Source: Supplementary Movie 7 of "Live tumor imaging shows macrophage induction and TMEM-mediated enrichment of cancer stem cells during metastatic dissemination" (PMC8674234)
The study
The authors use intravital multiphoton microscopy in anaesthetised mice bearing orthotopic MDA-MB-231 human breast tumours, viewed through a mammary imaging window, to compare the behaviour of cancer stem cells and non-stem cancer cells. Tumour cells carry tdTomato (red, whole-cell volume marker) and SORE6>GFP, a reporter of Sox2/Oct4 activity; cells with GFP above a control threshold count as stem cells (SORE6+), the rest as non-stem (SORE6-).

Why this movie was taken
It follows SORE6- tumour cells selected as migrating, as a comparison for movies of SORE6+ cells; a companion movie shows a SORE6- cell close to a blood vessel. Panel A is the tdTomato signal; E appears to be the edge-filtered image mentioned in the supplement. B and D look like black-and-white cell masks, and C like a crop of one cell, but the panels are not explained. The printed clock runs 00:00 to 27:30, probably min:s, about 2.5 min per frame. No scale bar is visible; the mouse strain is not stated for this movie.

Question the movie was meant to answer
How do the shape and edge of SORE6- tumour cells change over time as they move, and what kinds of protrusion, if any, do they make?

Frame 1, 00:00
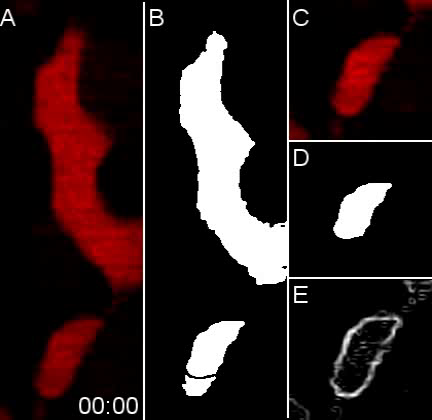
These are human MDA-MB-231 breast cancer cells inside a living mouse mammary tumour, where carcinoma cells crawl through collagen-rich stroma among macrophages and vessels, none of which is labelled here. A moving tumour cell polarises: actin polymerisation or cortical pressure pushes out a leading edge, adhesion or friction grips the matrix, and actomyosin contraction draws in the rear. In other intravital work on this cell line, fast-moving cells lacked invadopodia, whereas slow, matrix-degrading cells extended small invadopodial protrusions (PMC4227649). The movie asks which pattern SORE6- cells follow. Because tdTomato fills the cytoplasm, it reports cell shape but not actin, adhesion or protease activity, and the GFP status has to be taken from the authors.

At the start the cells are already elongated. The smaller cell is a compact spindle, blunt at one end and tapering to a point toward its neighbour, with a mostly smooth edge-filtered outline and no long protrusion. Faint tdTomato specks beyond the point could be a thin process or out-of-focus material. The larger body is long and curved, with a narrow far end and a pointed bulge on its flank; its near arm runs out of the imaged field, so its true rear is not seen, and it may be one stretched cell or several in file. The mask cuts the small cell in two, but its tdTomato is continuous, so this is probably segmentation, not division. Direction of travel cannot yet be read.

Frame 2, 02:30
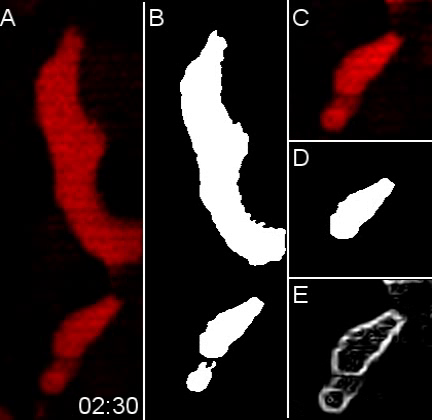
The smaller cell has polarised, and its direction can now be read: the tapered end has advanced toward the larger neighbour and the bulk of the cytoplasm has followed. The rear has hardly moved, so a dim, narrow neck now joins the advancing body to a small round knob. The larger body's far end stays put, so whole-tissue drift is unlikely. The front is a single blunt taper with no fine side branches in the edge-filtered outline, closer to a pseudopod than to thin invadopodium-like processes. Actin-driven extension probably leads, with the rear still held by adhesions or squeezed in a matrix gap.

The neck lies close to where the first mask cut the cell, so that cut may not be just segmentation, as I suggested. The knob could be an unretracted tail or a second cell in file; nothing shown establishes division.

Meanwhile the larger body's margin facing this cell has drawn back and its flank point has blunted, through retraction or a shift in focus.

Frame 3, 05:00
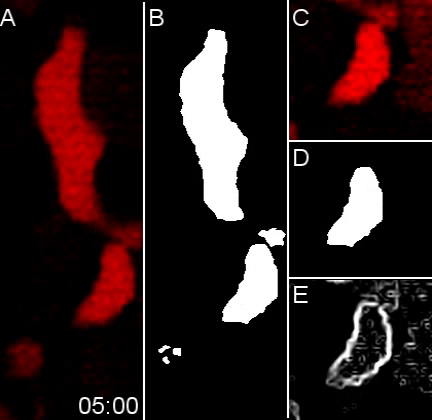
The smaller cell has let go at the rear and moved as a whole, completing the step begun with the front's advance. Its body has travelled about half its length, the neck is gone, and the back is now a short, smooth taper. Loss of rear adhesion plus actomyosin contraction would probably do this. The front has widened into a blunt lobe and turned toward the larger neighbour, still without fine branches; the speckle beside it in the edge-filtered image is probably background noise. This again favours pseudopod-led movement.

The knob's fate is open: the tail may have been drawn into the body, while a dim round object now lies off to the side, behind the cell. It may be the knob as a separate cell or shed piece, or another cell coming into focus.

The neighbour's curved arm has thinned to a faint strand while its far part holds still, so the arm retracted, left the focal plane or belonged to another cell. The migrating front now abuts that strand, though true contact is unresolved.

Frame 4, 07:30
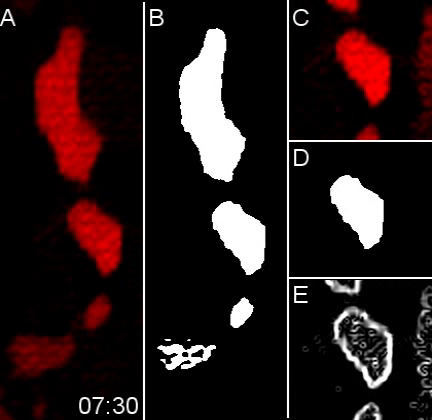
The tracked cell has taken another step at a similar pace, moving over half its length and swinging its front round to point along the neighbour's axis. It now partly fills space the neighbour held, because the neighbour's near end has shortened by about a fifth while its far end stays fixed. Local retraction or loss from the focal plane therefore fits better than drift. The faint strand is gone and a dark gap separates the two, so their earlier abutment was not lasting contact.

The front is a broad, rounded lobe and the rear tapers, with no thin protrusion resolved in the edge-filtered outline. Pseudopod extension with prompt rear contraction is still the likely mechanism; the turn may follow a matrix track, unlabelled here.

A small separate spindle now lies where the cell's rear was. It could be a shed tail fragment, but a following cell entering focus is equally possible. The dim object behind has also broadened toward it, so cells may be moving in file, as reported in other breast tumours.

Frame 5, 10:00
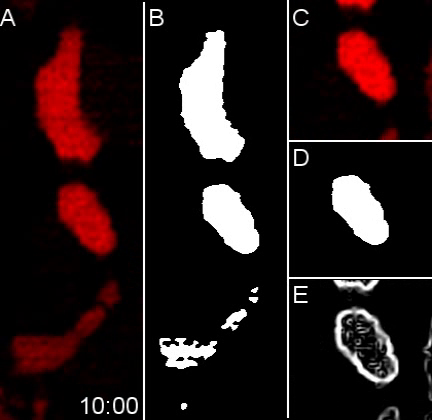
The tracked cell keeps advancing along the neighbour's axis but has slowed, moving about a quarter of its length against more than half in the previous step. Its rear has followed at nearly the same pace, and the pointed tail has rounded up while the angular flank has smoothed. Probably actomyosin contraction has drawn in the tail and front extension is less vigorous, or this is simply a slower phase of stepping. The front stays broad and blunt, with no thin protrusion resolved in the edge-filtered outline, so it still looks pseudopod-led.

The neighbour's near end has withdrawn again by roughly the advance of the cell's front, keeping the gap open while its far end holds still. The follower is thus not catching up; coordination between them is only a guess.

Behind, the dim cell now appears joined to the spindle, with a fainter piece beyond. That weakens the shed-tail idea and favours a thin process reaching along the vacated path, although a focus change could also reveal it.

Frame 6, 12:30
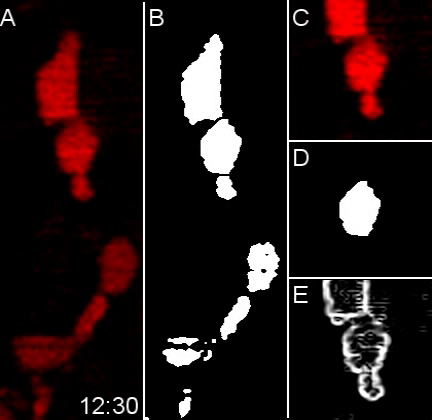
The tracked cell has speeded up again and repeated the sequence seen at 02:30. Its front has advanced by over three-quarters of its previous length, while its cytoplasm has gathered into a rounded body trailing a small knob on a narrow neck. The rear has followed, though less far, so adhesions or a tight matrix gap probably held the tail while actomyosin drove the body forward. The single-cell mask omits the knob, so it understates the true elongation. The front tapers without resolved fine protrusions, still fitting pseudopod-led movement.

The gap to the neighbour has closed, and the two now abut. This body fills space the neighbour's near end held, so a detached piece of the neighbour remains an alternative identity at this frame interval.

Behind, the fainter piece seen beyond the spindle at 10:00 has probably become the dim rounded body now there, which is nearly five times larger in outline and lies about a third of a cell length further along the vacated path. The far dim cell has not shrunk to match, so a simple process from it, as I favoured, looks less likely than another cell entering focus and following in file.

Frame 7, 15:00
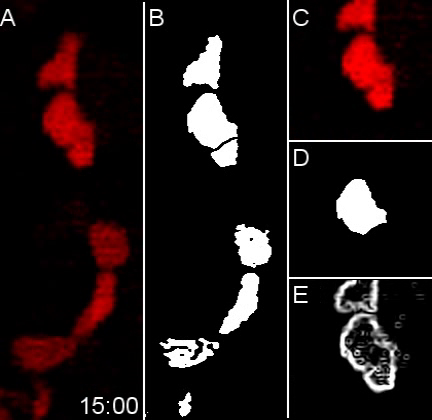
The tracked cell has finished its second stretch-and-retract cycle. Its rear has advanced slightly more than its front, the narrow neck has filled out, and the former knob now forms a broad, blunt tail with continuous tdTomato. This supports the knob being the cell's own trailing end, probably drawn in by actomyosin as rear adhesions released or the tail cleared a matrix constriction. The mask still cuts off that tail, and the side point it leaves is not a convincing protrusion. The front is again a wide, smooth lobe, fitting pseudopod-led movement.

The neighbour's near end has withdrawn by over a third of its length while its far end holds. The gap has reopened, so the contact was again brief; a focus change or cell-identity swap remains possible.

Behind, the dim rounded cell has moved forward and the spindle's front has extended after it, while the spindle's rear stays near the stationary far cell. Their shared direction strengthens the case for cells moving in file, perhaps along a common matrix track.

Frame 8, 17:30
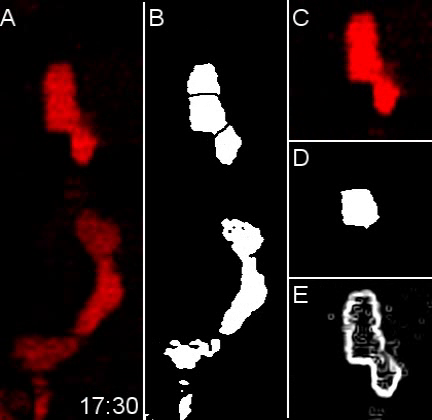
The tracked cell appears to have begun a third stretch phase. Its tail tip has barely moved, while the front of the continuous tdTomato body lies further along the same axis, so the whole is about 40% longer. A pinch has reappeared ahead of the tail knob, probably where a matrix gap squeezes the cell or where rear adhesions resist actomyosin pull. The front stays broad and blunt, without resolved fine protrusions, and the body has narrowed, as if advancing along a confined track.

The neighbour's far end, stationary until now, has vanished, and the body's front fills space its near lobe held. One mask cut lies where the gap was, so that front could instead be the neighbour, shortened and abutting. If so, much of the apparent advance is not the tracked cell's. The selected mask keeps only the middle piece and cannot report its shape.

Behind, the dim cell has moved forward again. The spindle has extended to touch it and thickened midway, its rear still held, strengthening the case for movement in file.

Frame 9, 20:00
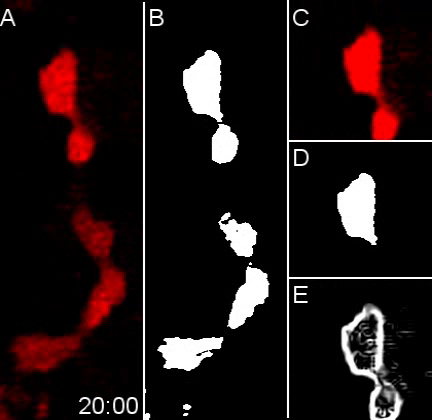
The tracked cell's main body has pulled further ahead while its tail stays anchored, so the third stretch phase continues. Front and back of the body advanced together by about a fifth of its length, but the knob's far tip has hardly moved. The joining region has thinned to a dim neck and the knob has rounded. Rear adhesions or a tight matrix pore probably hold the knob against actomyosin pull. A second cell following behind is still possible, since tdTomato cannot show whether the membrane is continuous.

The front has narrowed from a blunt end to a rounded taper with an angular shoulder, without resolved fine protrusions, so it still fits a pseudopod. The body now moves as one smooth unit and its internal mask cut has gone, which weakens my suggestion that its front was the neighbour. The selected mask's apparent enlargement is therefore segmentation, not growth.

Behind, the dim cell has tapered toward the knob and edged forward. The spindle has shortened and its rear has drawn slightly forward, consistent with rear retraction.

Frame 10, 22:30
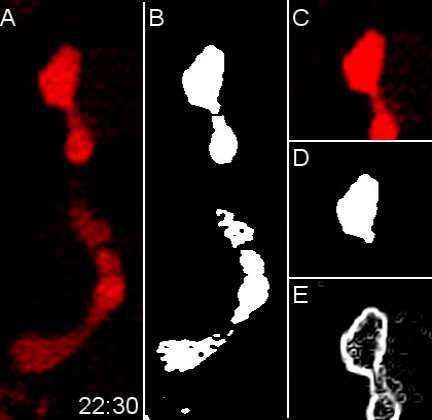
The tracked cell is still tethered at the rear and its advance has slowed: the body has moved forward by less than a tenth of its length, against about a fifth in the last interval, while the knob's far tip has not moved. The joining neck has roughly doubled in length, yet it has also thickened: where it was thinnest it now carries about three-quarters more tdTomato. A passively stretched bridge should thin as it lengthens, so cytoplasm may be entering the neck, or the knob may be a second cell pushing its own front after the body. Continuous tdTomato cannot separate these. If it is one cell, resistance from the held rear probably limits the body's progress. The front stays a smooth, rounded taper and its shoulder has softened, with no fine protrusion resolved.

Behind, the spindle has pushed a blunt lobe forward by about a fifth of its length, into space left by the dim cell's rear, and a dimmer band now separates the lobe from its thicker body. A tapering strand links its rear to the far cell, either a trailing tail or that cell's own leading process. Both fit movement along a shared track.

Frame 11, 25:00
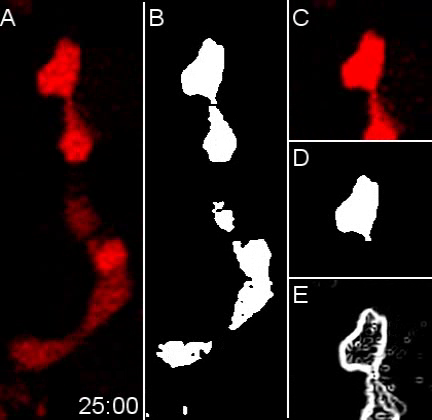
The tracked body and its knob are still linked, but the link looks even less like a plain trailing tail. The body has advanced by about a tenth of its length, while the knob's rear has hardly moved. The narrowest point has shifted forward to the body's back edge, and the knob has broadened into a cone tapering toward it. Tension on a held tail could draw it out this way, but so could a second cell sending its own front along the same path, so I favour the single cytoplasmic bridge less strongly. The body's front is narrower and angular, without a resolved fine protrusion.

Behind, the spindle's brightest tdTomato has moved from its thick middle into the front lobe, which has widened and advanced slightly, while its rear remains as a dimmer taper. Soluble tdTomato should even out within one cell well inside this interval, yet brightness drops by almost half across a sharp border where the width barely changes. The lobe is therefore probably thicker or nearer the focal plane, or it is a separate cell moving up the track; flow into a pseudopod alone would not make such a step. The strand to the far cell has faded, and the dim cell ahead has edged forward, again consistent with movement in file.

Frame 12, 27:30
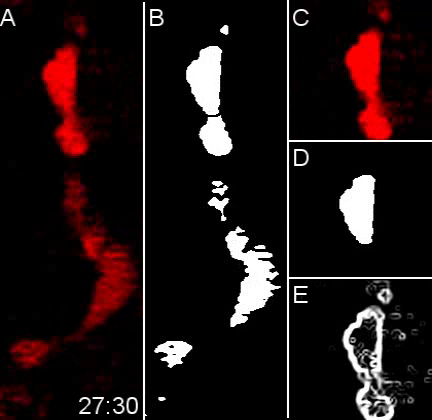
The tracked cell has paused its advance and shortened from both ends: its front has drawn back by about a tenth of the body's length, while the knob's rear, nearly fixed before, has moved forward by a similar or slightly larger amount. The link has thickened and the body's back now tapers smoothly into it. Actomyosin contraction in one cell would pull both ends inward like this, so the bridge I downgraded at 25:00 regains some support, though the change is small and two abutting cells remain possible. A small dim tdTomato piece ahead is separated by a gap, so it cannot be called a protrusion; it may be another cell entering focus.

Behind, the dim cell has stretched forward, and the spindle's front has narrowed and reached toward it while its rear holds. The spindle's lobe has lost most of its extra brightness within one interval, so a shift in depth is a likely reason it stood out. The spindle's comb-like edge is probably tissue motion during scanning, not filopodia. The far cell has lost its arm toward the spindle.

Over the movie, the tracked SORE6- cell advanced by intermittent stretch and retraction behind mostly blunt fronts. No invadopodium-like process was resolved, but tdTomato could miss fine ones.

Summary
SORE6- breast cancer cells here probably crawl by pushing out a blunt leading lobe, then contracting and releasing the rear. tdTomato shows only the resulting shapes, so actin-driven pseudopods and pressure-driven amoeboid lobes cannot be told apart; the authors call the movement amoeboid. From 00:00 to 15:00 the tracked cell's front advanced almost three starting cell lengths. It stretched (02:30), released its rear (05:00) and kept stepping, slowing at 10:00. It stretched again at 12:30, with a knob on a narrow neck, and shortened by 15:00. From 17:30 to 20:00 the body pulled ahead of a nearly fixed knob. Net advance then almost stopped, and at 27:30 both ends drew inward.

Ahead, the neighbour lost visible length from its near end until it could no longer be distinguished at 17:30. Behind, other cells appeared and some advanced along a similar curved path, suggesting movement in file; streams of MDA-MB-231 cells are known from other intravital work (PMC4227649). Identity is least secure after 15:00, when the body occupies the neighbour's former place. Yet body plus knob then cover about the area the tracked cell had at the start, well below tracked cell and neighbour added together, which favours one cell.

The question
The movie answers this partly. The selected cell changes from a compact spindle (00:00) to a broad-fronted wedge (07:30), then a lobed body with a blunt tail (15:00). From 17:30 a pinched, dumbbell-like shape follows, still present at 20:00 and 27:30, if body and knob are one cell. Its edge is mostly smooth, with broad or tapered fronts; narrow necks form at the rear. No invadopodium-like protrusion is resolved. The companion movies make this absence more informative: the SORE6+ cell of Movie 6 shows thin spikes in about half its frames, even when reduced to the cell size seen here, while the SORE6- cell of Movie 8 shows none. In this movie the same test finds only joining necks, contacts and corners of the outline. These are single cells imaged separately, so they illustrate the contrast and do not prove it. Fine or short-lived protrusions could still be missed at 2.5 min intervals, the mask sometimes drops the tail, and SORE6 status is not visible.

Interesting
First, the leading cells keep the same side shoulder in nearly the same place at 00:00, 07:30, 15:00 and 20:00, still present at 25:00. The neighbour and the later tracked body share almost the same outline there, while the neighbour shortens only from its near end. Fixed surroundings, such as a collagen track or vessel wall, may mould cells passing through; an identity swap could also explain it. Confidence is moderate. Collagen second-harmonic imaging with a vessel label would test this.

Second, the neighbour's far end stays put until 15:00 while its near end withdraws, and contacts with the follower are brief. The neighbour may be travelling ahead and leaving the focal plane there, or retracting after contact. Confidence is low. Faster, deeper z-stacks with multicolour cells would separate these.

Third, advance stalls after 20:00 while the neck persists and, at 22:30, lengthens without thinning. A nucleus or adherent tail may be caught in a narrow gap with cytoplasm feeding the neck, or a second cell may be pushing up behind. Confidence is low. Nuclear and membrane labels would settle cell number; photobleaching one lobe would test cytoplasmic continuity.

